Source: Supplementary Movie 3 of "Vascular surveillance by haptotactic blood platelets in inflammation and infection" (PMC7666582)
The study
The authors film single platelets, which have no nucleus, on coated glass and in mouse blood vessels, and test what the actin-nucleating Arp2/3 complex does in their shape and movement.

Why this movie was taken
It belongs to the in vitro work on platelet shape on fibrinogen-coated glass. It appears to join several clips. The opening one is a grey, transmitted-light view, probably phase contrast, of a single platelet, probably human; the authors print the word "Filopodia" on it. The closing one is labelled CK666, a drug that inhibits Arp2/3 (CK689 is the inactive control compound). It is shown in inverted grey, so dark means more signal; this is probably LifeAct-eGFP, which marks filamentous actin, in a mouse platelet. The clips in between were not checked. The methods give 20 s per frame for transmitted-light movies and 6 s for LifeAct-eGFP. The printed clock is probably minutes:seconds and may restart with each clip. Scale bar 5 µm in both clips seen.

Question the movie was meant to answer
How do the outline, position and actin of a platelet on fibrinogen change over time, and do they differ when Arp2/3 is inhibited?

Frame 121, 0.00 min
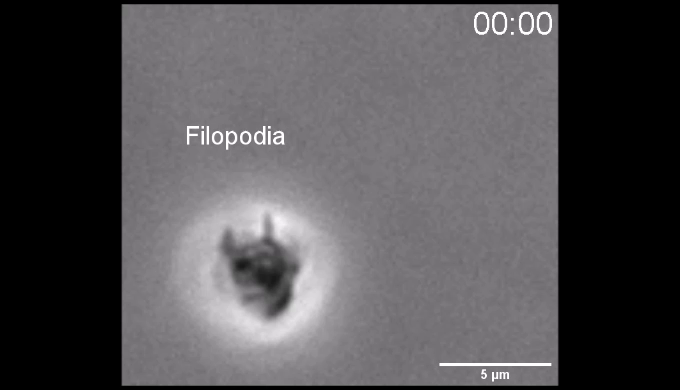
A single platelet has landed on fibrinogen and is at an early stage of activation: it has put out filopodia but has barely spread. Its body is still compact, about 3 to 4 µm across, and two spikes of roughly 1 µm project from the same side. The dark, uneven interior is probably crowded granules and folded membrane, and the strong phase halo fits a cell that is still thick.

Platelets have no nucleus, so they change shape with proteins they already carry. In other work, integrin αIIbβ3 binds fibrinogen and signals through Src and Syk kinases to Rho-family GTPases, while released ADP and thromboxane reinforce activation. The resting disc, supported by a microtubule ring, then gives way to actin-driven protrusions. Filopodia contain bundled, mostly unbranched filaments. The Arp2/3 complex builds the branched network that pushes out flat lamellipodia, and myosin II pulls on the attached filaments.

The experiment asks whether the platelet goes on from spikes to a sheet, whether it then moves, and which steps need Arp2/3, which CK666 inhibits. One frame cannot show whether these filopodia are growing or retracting, and the spikes' position on one side does not establish a direction of travel.

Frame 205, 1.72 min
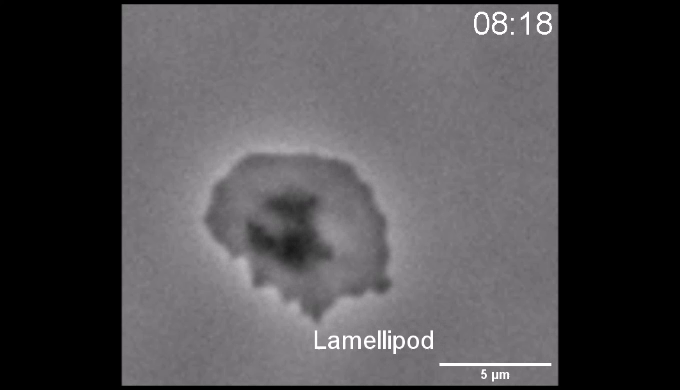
The platelet has gone from spikes to a sheet in about eight minutes by its printed clock. By 01:18 it bristles with more filopodia and one thick protrusion about 2 µm long. Thin sheets appear by 02:42, and a one-sided crescent at 04:06 expands around the body, so the sheet comes to span about 8 µm. Arp2/3 branching probably drives this expansion while new integrin bonds hold the sheet down, but neither is labelled here.

The fading halo and the central mass breaking into paler patches suggest that the platelet flattens and its granule-rich centre spreads out, perhaps with some secretion. Membrane probably comes from the platelet's folded surface reserves.

Growth largely levels off after 05:30 while the outline rounds up. One lobe narrows to a point between small notches, suggesting local retraction between adhesions, probably by myosin II. The centre shifts about 2 µm toward the first sheet, but asymmetric spreading explains this without migration.

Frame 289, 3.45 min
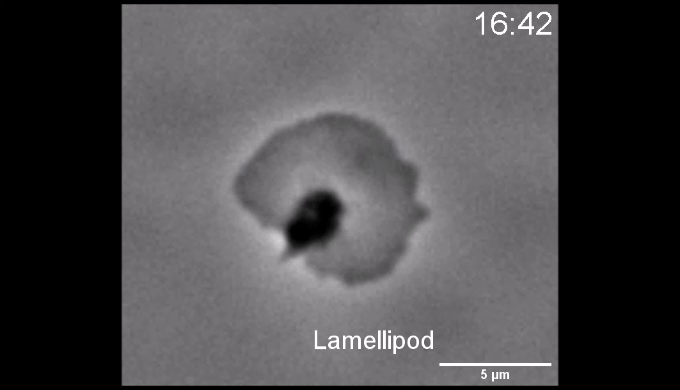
The platelet breaks symmetry and starts to crawl: a broad lamellipod advances on one side while the opposite edge retracts. Its area holds near 42 to 45 µm² and its span near 9 µm as its centre shifts about 2 µm in 8.4 minutes (roughly 0.25 µm/min). Because the rear withdraws as the front gains ground, this is translocation, no longer just asymmetric spreading.

Advance and retraction run together from the start. By 09:06 the sheet has gained about 2.8 µm² ahead and lost about 3.1 µm² behind, where a deep notch leaves short spikes, probably retraction fibres on lingering adhesions. This balance suggests that membrane and actin freed at the rear are reused at the front, although neither is labelled. From about 12:30 the scattered dark centre draws together, and by 16:42 it is a compact, thick mass at the rear with one small tail. Myosin II probably gathers this granule-rich material and pulls the rear free, while Arp2/3 branching probably renews the front. In other work, migrating platelets adopt this half-moon shape and need myosin IIA.

The regathered centre suggests the earlier pale patches reflected spreading-out more than secretion.

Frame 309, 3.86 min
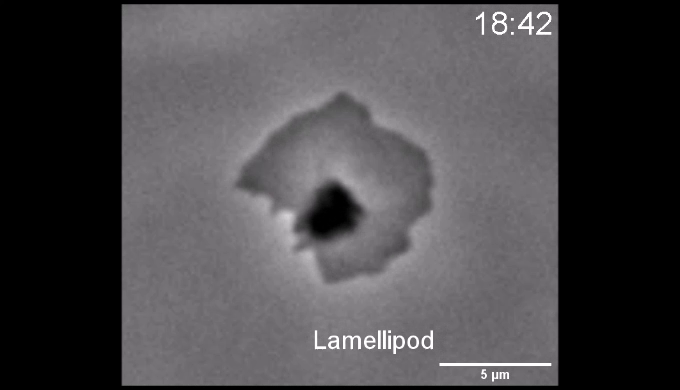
The platelet keeps crawling, but its front now advances in separate lobes while tension sharpens its outline. In two minutes the forward margin pushes out up to about 0.9 µm at one tip and roughly half that in a second lobe, while the edge between them straightens and then dips into a notch. A flank also withdraws from about 17:42, leaving steps. Arp2/3-driven assembly is probably winning in some places while myosin II pull or lost adhesion wins in others.

The granule-rich body moves about 0.8 µm in the direction of travel and changes from elongated to more compact. The rear margin beside it hollows inward, and its single tail becomes several short spikes, probably retraction fibres. The two rear corners barely move and become more pointed, as expected if integrin adhesions pin them while the edge between contracts. The body is therefore moving faster than the outline as a whole, so this is a partial step forward with the sides still anchored.

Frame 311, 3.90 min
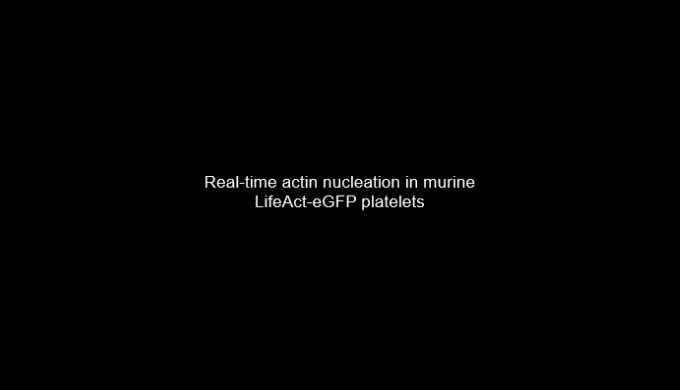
No platelet is visible now: the crawling cell's record ends at 18:42 with its sides still anchored, and a title introduces mouse platelets carrying LifeAct-eGFP. The next cells are therefore different ones, and nothing here shows whether the first platelet went on to free its rear.

The new clips can test what the transmitted-light view left as inference, namely where filamentous actin sits as the edge advances or withdraws. LifeAct is a short peptide that binds actin filaments, so its signal reports filament density. It does not directly show nucleation, despite the title's wording, and it cannot by itself tell Arp2/3-branched networks from filopodial bundles or contractile filaments. A thick centre may also look bright simply because it holds more material.

If Arp2/3 builds the front, an actin-rich advancing margin should weaken or disappear under CK666 but persist with the inactive CK689, while bundled filopodia may survive.

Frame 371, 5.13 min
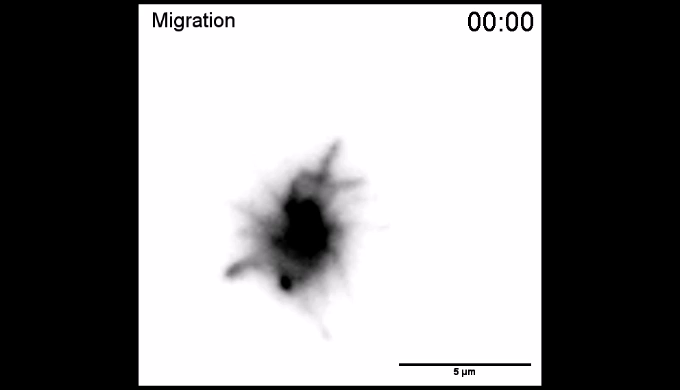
This mouse platelet is still early in spreading, even though its clip is titled "Migration". Its filamentous actin is arranged radially, with no polarised front or rear yet. LifeAct is densest in a core of about 2 µm, from which fine spokes cross a faint skirt into uneven spikes, giving a total span of 6 to 8 µm. The spikes are probably filopodial bundles, and the weak signal between them suggests thin lamellipodial sheet just beginning to fill in, much like the first platelet around 01:18 to 02:42.

The core is saturated, so thickness and true actin enrichment cannot be separated there. A separate dense spot about 0.5 µm across, near the cell margin, may be an actin nodule. In other work these podosome-like structures form in spreading platelets and need Arp2/3 and WASP, but a small fold or a filopodium seen end-on would look similar.

The clock restarts at 00:00, so this is a starting state, and no movement can be read from it yet.

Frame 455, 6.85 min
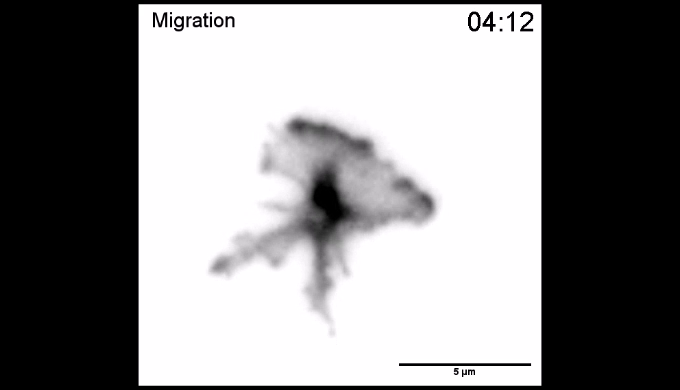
The platelet polarises: filamentous actin shifts from radial spokes to a one-sided fan. Blade-like lobes replace spikes first (by 00:42). They then widen and merge on one side, forming a sheet by 03:30 and a broader fan by 04:12. The sheet fills gaps between protrusions and also carries the cell outward: its LifeAct-positive area rises by roughly 40% and its span from about 7 to 9 µm.

LifeAct now concentrates in broken bands about 0.5 µm wide along the fan's margin, over a paler interior. This is expected if Arp2/3 assembles branched filaments at the membrane and they thin out behind it, although ruffling could also thicken the rim. Opposite, two arms persist between bare gaps, probably still adherent, so this is symmetry breaking rather than clear crawling.

The saturated core shrinks and its centre shifts about 1.4 µm toward the fan, mainly after 02:06, as its rear part disperses. The earlier spot was gone by 00:42 and others appeared briefly at spike tips, but one beside the core stayed within about 0.3 µm from roughly 00:36 to 02:40. Nodules on fibrinogen typically last about 20 s in other work (PMC4458878), so this persistent spot is more likely a fold or part of the core.

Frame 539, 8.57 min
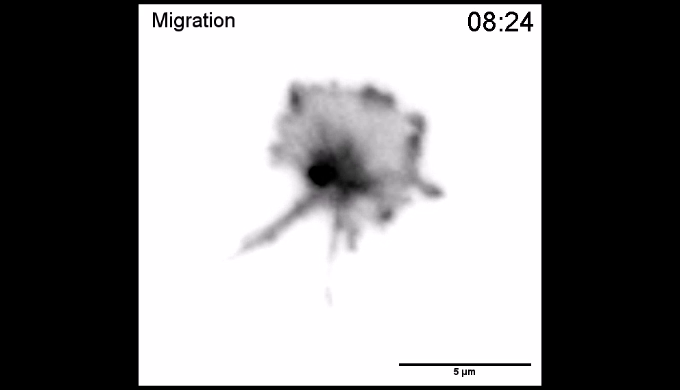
The platelet now crawls: over 4.2 minutes the fan's margin advances about 1.3 to 2 µm and the two trailing arms withdraw. The centre of its outline moves about 1.9 µm (near 0.45 µm/min) while its area stays close to 29 µm². This is actual translocation, beyond the symmetry breaking seen earlier.

The front gains ground in bursts, with most of its forward gain coming between about 05:40 and 06:40. Dense LifeAct bands appear at one stretch of margin and are gone or elsewhere 42 s later, and the deep notches at 07:00 and 07:42 soon fill. Arp2/3-driven assembly probably switches on and off locally, although ruffles would also look dense.

From 05:36 to 07:42 a dense spot moves about 1.1 µm inward (about 0.5 µm/min) and joins the core while the front advances. This suggests retrograde actin flow, probably aided by myosin II, carrying a fold or other dense patch. The core's densest point then partly reflects this spot, so it is a poor guide to body movement.

The arms lose their side blades by 05:36 and become thin, like retraction fibres. One thins to a thread with a faint piece beyond its end by 08:24, either torn off or still tethered by actin-poor membrane.

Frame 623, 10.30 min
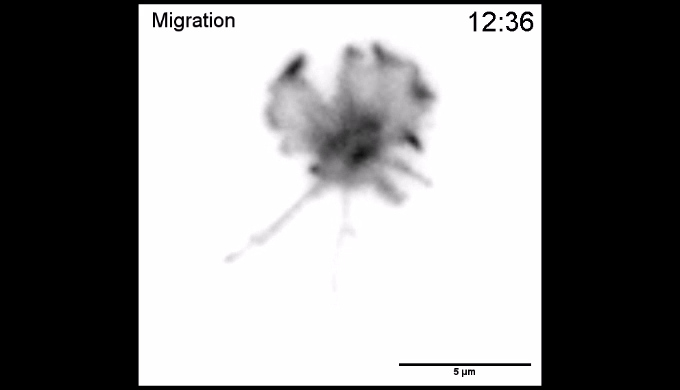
The platelet keeps crawling, but its front splits into lobes while its tail stays tethered. The margin gains about 1.5 µm by 11:12, then stalls as one notch deepens into a cleft nearly 2 µm deep by 12:36. LifeAct-dense bands still shift between lobe tips, so Arp2/3-driven assembly probably continues locally while the cleft loses adhesion or is pulled inward.

The dense spot in the core stays fixed from 09:06 and shrinks from about 1 to 0.4 µm, as the diffuse actin centre moves forward past it. Another spot darkens on one flank and holds still from 09:48 as the sheet beside it breaks into spikes. Each stays fixed on the glass for almost three minutes or longer, against a typical 20 s for nodules on fibrinogen in other work (PMC4458878), so anchored folds or longer-lived adhesion-linked actin fit better.

One trailing tether is reoccupied from the body. A blunt, actin-dense lobe at the rear joins it by 08:42, and its dense end runs about 1.1 µm outward along it by 09:24 (near 1.5 µm/min), narrowing as it goes. This looks like a protrusion, probably with assembly at its tip, using the old tether as a track. Faint actin then reaches the end piece by about 09:48, so that piece was tethered, not torn off. Both tethers later fade and thin with their tips nearly fixed, as retraction fibres do.

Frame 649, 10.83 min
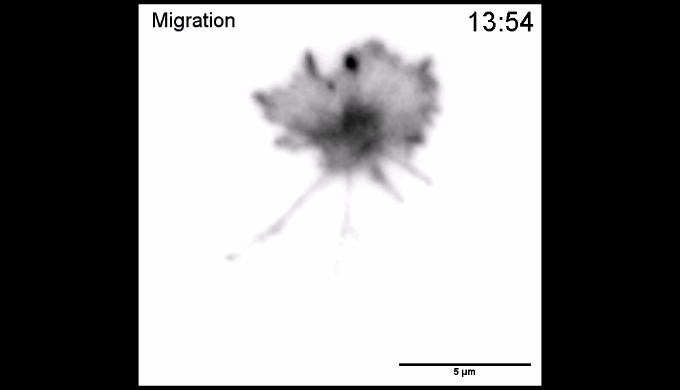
The platelet partly heals the cleft in its front and draws its body forward while the tail tethers hold. By 12:48 sheet already fills much of the gap, a change of more than 0.7 µm in 12 s and far faster than the front's usual advance. The actin-dense edge of one lobe swings across and becomes a compact dense spot at the seam by 12:54, so a folded edge closing sideways probably did much of the work. A shallow notch with a dense edge is back by 13:06, fills at about 13:30 and reopens beside a short spike, so that stretch of front stays unstable.

The fan widens about 0.5 µm and its tip gains little, whereas the diffuse core and the rear margin of the body move forward. The rear is catching up, probably through myosin II contraction, and the tethers thin with their main tips nearly fixed.

Filamentous actin in the core briefly forms a ring about 1.1 µm across around a paler middle (13:00 to 13:30), with a dense spot on its rear side. This could be actin excluded by packed granules, or contractile actomyosin.

Other LifeAct-dense spots turn over: the flank spot fades by about 12:54 and the old core spot by 13:42, while a marginal band condenses into a new 0.5 µm spot that drifts inward a few tenths of a micrometre, which fits slow retrograde flow.

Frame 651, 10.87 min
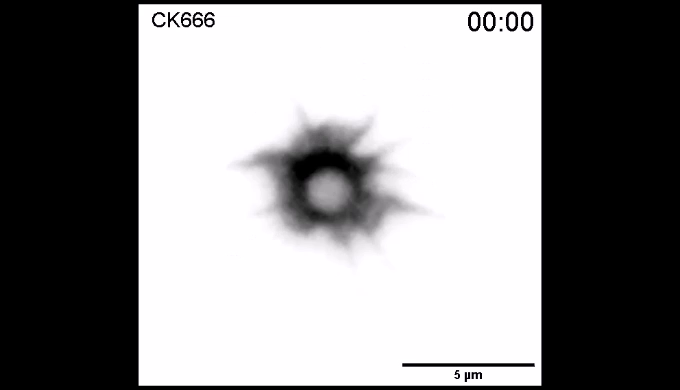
This is a different platelet under CK666, at the start of its own clip; the crawling cell's record ends with its tail tethers still attached. The new cell holds its filamentous actin in a ring with radial spikes and shows no broad, one-sided fan. Several spikes, up to about 2 µm long, give a span near 8 µm. They are probably filopodial bundles, which formins and Ena/VASP can build without Arp2/3. Short webs still join some spike bases, so sheet formation is not clearly abolished.

LifeAct forms a ring roughly 3 µm across, densest on one side, around a paler, sharply round centre of about 1.7 µm. Packed granules may exclude actin there, or it could be a vacuole. The ring may be contractile actomyosin, but thickness also adds signal.

The untreated LifeAct platelet also began spiky, so this state alone cannot be credited to the drug. The test is whether these spikes now merge into a fan and the cell moves.

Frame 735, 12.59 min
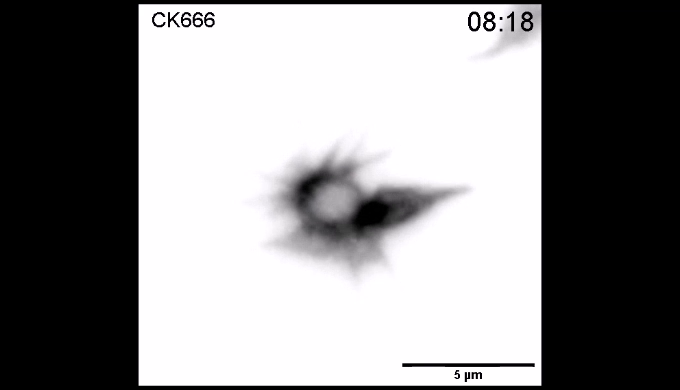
Under CK666 this platelet remodels its actin vigorously but does not crawl: its pale centre shifts only about 0.4 µm in 8.3 minutes, mostly early. An actin-dense patch first builds beside one long spike. By 04:06 both have gone, leaving an almost symmetric star of sharp filopodia around the ring.

The platelet then polarises differently from the untreated one. Spikes on the opposite side join into a blade whose tip moves from about 3.5 to 5.3 µm from the centre (roughly 0.4 µm/min), with a new dense patch at its base. Formin-built bundles zippering together, and myosin II gathering actin at the base, could explain this. Most other spikes shorten.

A faint web about 5 µm wide also spreads along one flank by 08:18, but it lacks the dense marginal bands of the untreated fan. It could reflect incomplete Arp2/3 inhibition or membrane stretched between filopodia. So polarity and some sheet persist, and one cell without its CK689 control cannot establish the drug's effect.

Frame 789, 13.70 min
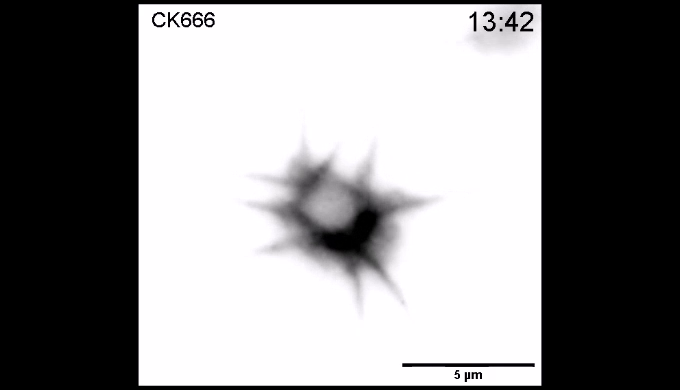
Under CK666 the platelet loses its brief polarity and returns to a star of filopodia, without crawling: the pale centre shifts only about 0.3 µm in 5.4 minutes. The blade loses its width and narrows to a spike. Its tip draws back about 0.4 µm by 09:18, then barely moves until a similar retreat after 12:54, suggesting an adhesion that held and then slipped.

The flank web is gone as a continuous sheet by 10:06, leaving sharp spikes, two of which keep nearly fixed tips. They may be bundles that were already inside the web, exposed as it withdrew. A small rounded web forms between spikes at 12:54, so sheet still appears but does not build into a fan, as expected if branched assembly is weak.

Filamentous actin leaves the side of the ring opposite the blade by 09:18. From about 09:00 the dense patch at the blade's base instead lengthens along the ring under the withdrawing web, covers roughly a third of it by 12:00, briefly looks like two patches, and is one arc at 13:42. Myosin II probably gathers this actin, but here the density does not lead to an advancing front.

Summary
A platelet has no nucleus, so it reshapes existing actin, membrane and adhesions. Integrin αIIbβ3 probably grips fibrinogen, Arp2/3 probably builds sheets, and myosin II probably pulls.

The transmitted-light platelet began compact with two filopodia (00:00), formed sheets by 02:42 and levelled off after 05:30. From 08:18 it gained sheet ahead and lost it behind in step, at nearly constant area. By 16:42 it had become a crawling half-moon with its granule-rich body at the rear, and its sides were still anchored at 18:42.

The untreated LifeAct platelet, a mouse cell on a new clock, replaced radial spokes with a one-sided fan by 04:12, its area growing by about 40%. The fan then advanced in bursts behind shifting marginal actin, split by 12:36 and partly closed by 12:54, with a shallow notch returning from 13:06. The centre of its outline moved about 3.2 µm between 04:12 and 13:54 while thin tethers trailed.

The CK666 platelet stayed spiky around an actin ring, at a steady area of about 20 µm². It formed a blade and a faint web by 08:18, lost the web by 10:06 and was a star again by 13:42.

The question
Partly answered. Without inhibitor, both platelets turned spikes into a polarised sheet and moved; the LifeAct cell also carried dense, shifting actin along its front (04:12 to 13:54). Under CK666, actin stayed in a ring, patches and spikes, no lasting fan formed, and the pale centre shifted only about 0.7 µm in summed steps by 13:42. This fits a need for Arp2/3 in sustained sheets and migration, but not in filopodia.

This movie has one CK666 cell and no CK689 clip. The same paper's Supplementary Movie 4 helps: on fibrinogen, CK689 platelets are crawling half-moons that extend cleared tracks, most CK666 platelets stay spiky and clear little beyond their own footprint, and migrating platelets given CK666 turn spiky. One CK666 platelet there still kept a rounded sheet, and webs persisted here too, so inhibition may be incomplete. A core or outline centre and a pale centre are not identical position markers, and Arp2/3 itself was never visible.

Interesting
1. One trailing tether was reoccupied by an actin-dense lobe that grew out of the cell's rear and ran along it at about 1.5 µm/min (08:42 to 09:24, untreated), against the direction of crawling. Retraction fibres may therefore serve as tracks for new protrusion. The outward movement is clear; whether filaments assembled at its tip is not. Photobleaching the lobe, with a membrane dye and CK666 wash-in, would test it.

2. Some LifeAct spots stayed fixed on the glass as the cell passed, whereas others drifted inward. The fixed ones lasted minutes, far longer than the roughly 20 s typical of actin nodules (PMC4458878), so anchored folds or other adhesion-linked actin are more likely. I am moderately sure of the two behaviours and unsure of their identity. Imaging vinculin and WASP with TIRF, plus a membrane marker, would test it.

3. Under CK666, filamentous actin lengthened into a dense arc around a pale centre (09:00 to 13:42) without producing a front. The untreated cell also showed a smaller, brief ring in its core (13:00 to 13:30), so the ring need not be a drug effect; its persistence might be. Myosin II may be contracting actin around packed granules, with contraction no longer coupled to protrusion. This is tentative, since thickness also adds signal. Labelled myosin IIA and granules, blebbistatin (a non-phototoxic form), drug washout and CK689 would test it.

